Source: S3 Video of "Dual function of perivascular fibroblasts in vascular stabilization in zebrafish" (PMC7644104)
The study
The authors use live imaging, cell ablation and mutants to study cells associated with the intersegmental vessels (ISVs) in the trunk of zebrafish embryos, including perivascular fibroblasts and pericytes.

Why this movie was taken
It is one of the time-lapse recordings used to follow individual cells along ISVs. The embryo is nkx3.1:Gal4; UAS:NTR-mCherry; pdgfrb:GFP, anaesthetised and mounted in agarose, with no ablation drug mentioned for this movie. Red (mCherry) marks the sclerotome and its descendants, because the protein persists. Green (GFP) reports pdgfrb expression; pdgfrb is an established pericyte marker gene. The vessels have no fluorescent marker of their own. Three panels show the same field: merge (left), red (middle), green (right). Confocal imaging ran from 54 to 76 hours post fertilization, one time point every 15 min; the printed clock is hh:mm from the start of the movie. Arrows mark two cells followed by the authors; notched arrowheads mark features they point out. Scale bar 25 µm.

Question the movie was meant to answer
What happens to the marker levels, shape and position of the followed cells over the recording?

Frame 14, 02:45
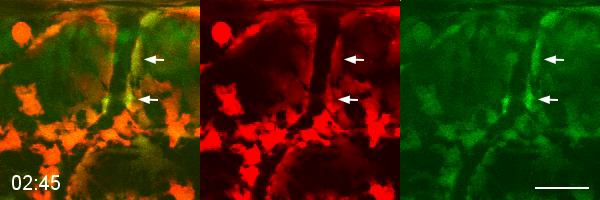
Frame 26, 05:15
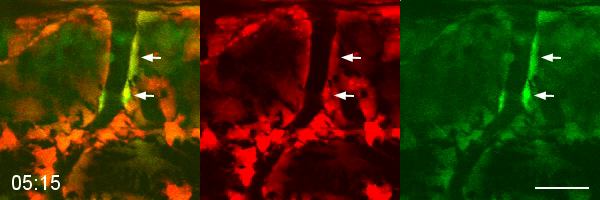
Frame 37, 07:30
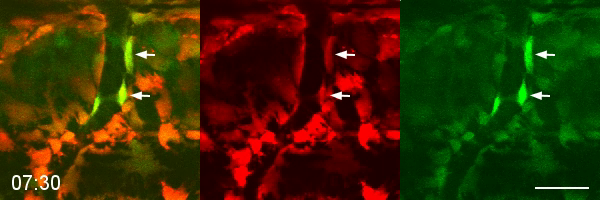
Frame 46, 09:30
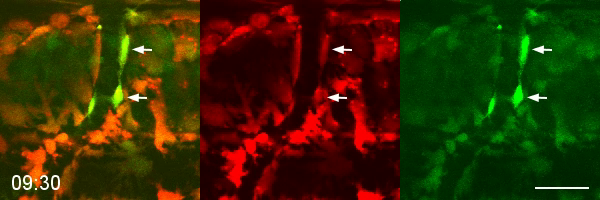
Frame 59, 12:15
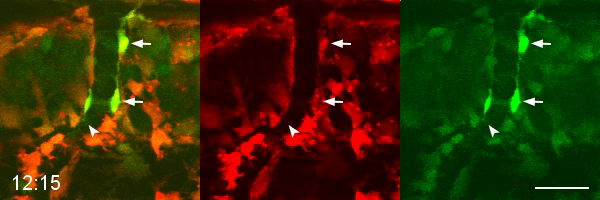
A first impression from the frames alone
Selective pdgfrb activation among sclerotome-derived cells that all line the same vessel. Seen: three wall cells raise pdgfrb:GFP while a thin mCherry-rich lining on the same vessel stays GFP-low and keeps its mCherry to the end. The fibroblasts at the vessel base also stay GFP-low. Established: mural precursors need inductive signals, with Notch implicated in zebrafish trunk. Inference: wall contact is not sufficient, so cells may differ in prior competence, local Notch contact, or true basement-membrane contact. The GFP-low lining could instead be a myotome-boundary (tenocyte-like) fibroblast that only looks apposed.

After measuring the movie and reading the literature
Only some vessel-wall fibroblasts switch into pericytes
Beside one small zebrafish vessel, 3 of 10 followed mCherry-labelled objects strongly switch on a pericyte reporter and 7 do not, a selectivity the source paper already counts (100 of 1208 cells) and discusses in terms of Notch signals or cells that differ from the start.

What cannot be tested comes first. This movie has no vessel marker, no Notch reporter and no separate z-planes, so neither contact with endothelium nor the cause of activation can be read from it.

What is seen is selective reporter activation. Of ten mCherry-positive objects I followed on or beside one vessel, three raise pdgfrb:GFP strongly: the top right cell from 132 to 253, the lower right from 143 to 251 and the opposite cell from 164 to 237 by frames 56-62, the first two saturated. The other seven do not. The upper lining falls from 86 to 76 and ends at 60. Four neighbours or base areas and a dorsal corner cell all fall over the same interval. The lining keeps its mCherry (142 and 173 at the end). Opposite trends in one field exclude bleaching or focus as the cause.

Some measurements blur this picture. The lower lining rises modestly, from 83 to 105, before returning to 88, and a round GFP-positive object beside it may contribute. The rise in the three cells starts within the first frames, not at frame 15. They also begin with a higher green-to-red ratio (0.58-0.72) than six of the seven others (0.28-0.53). I tested whether that predicts fate: the dorsal corner cell begins highest of all, at 1.03, and does not rise while visible. So early reporter level is not a sufficient predictor, and an early start would look the same.

In S2 Video, with other reporters, one traced cell rises from 105 to 232 while an opposite-wall cell stays at background. That red line is mosaic, so the negative is weak.

The reader's inference that wall contact is not sufficient is plausible but untested. The source found gaps under 5 of 14 fibroblasts and none under 10 pericytes, so cells that look apposed need not be. The lining could also be a boundary fibroblast; tenocytes share its lineage and position.

The paper already reports the selectivity and cites this movie: 100 of 1208 mCherry+ GFP-low fibroblasts convert. Its Discussion asks how they are selected, offering local Notch or a mixed population, two of the reader's three suggestions. A review describes Notch-active pdgfrb-low cells raising pdgfrb and extending processes while Notch-inactive cells lower it.

The observation is real, ordinary for this system and already published with its leading explanations. All that is added is per-cell tracks for non-converting neighbours on one vessel.

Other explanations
(a) The lining is a tenocyte or boundary fibroblast that only looks apposed: about 0.3, for the lining alone. For: strip along the myotome edge; visible gaps under 5/14 fibroblasts versus tight contact in 10/10 pericytes; tenocytes share origin and boundary position. Against: no obvious tree-like processes, and the strip borders the dark lumen. Not resolvable without a vessel marker.
(b) Pre-existing competence readable as early GFP: about 0.1. For: the 3 risers start at G/R 0.58-0.72, above 6 of 7 non-risers (0.28-0.53). Against: the dorsal corner cell starts highest of all (GFP 178, G/R 1.03) and does not rise while visible (151 at frames 56-62); and the risers may have already started. Competence not visible in this reporter is untested.
(c) Lining simply later: cannot be excluded; the lower part's modest rise falls back by the end.
(d) Focus, bleaching or saturation: below 0.05, since opposite trends occur in one field and lining mCherry is kept.

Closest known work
PMC7644104 (source, opened) is nearest: same movie, same selectivity, same two hypotheses. Left over: only per-cell GFP tracks for the non-converting neighbours on this one vessel. PMC8537713 (review, opened): only a few pdgfrb-low perivascular cells become mural; Notch-ON cells raise pdgfrb and extend processes, cells without Notch activation reduce it; it reports Ando et al. 2019 (Development), whose text my search did not find. PMC6235400 (opened at passages): tenocytes share origin and boundary position; the passages read do not address pericyte choice. PMC9042226 (opened at passages): pdgfrb-high mural cells emerge on arterial ISVs; no progenitor choice in the passages read.

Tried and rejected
Early G/R as a predictor of fate: tested on five further objects and not supported, because the highest starter did not rise. Bleaching, drift and focus as the cause: rejected, since opposite trends occur in one field. Pixel-selection bias: ranking by sum and by green gives the same split; red ranking picks neighbouring red pixels in late pericytes and was not used. G/R ratio map: noise-dominated in the dark lumen. S1 Video as a control: not informative. Upper lining at frames 12-18 (GFP 107) is unstable, probably because the round GFP+ object enters the window.

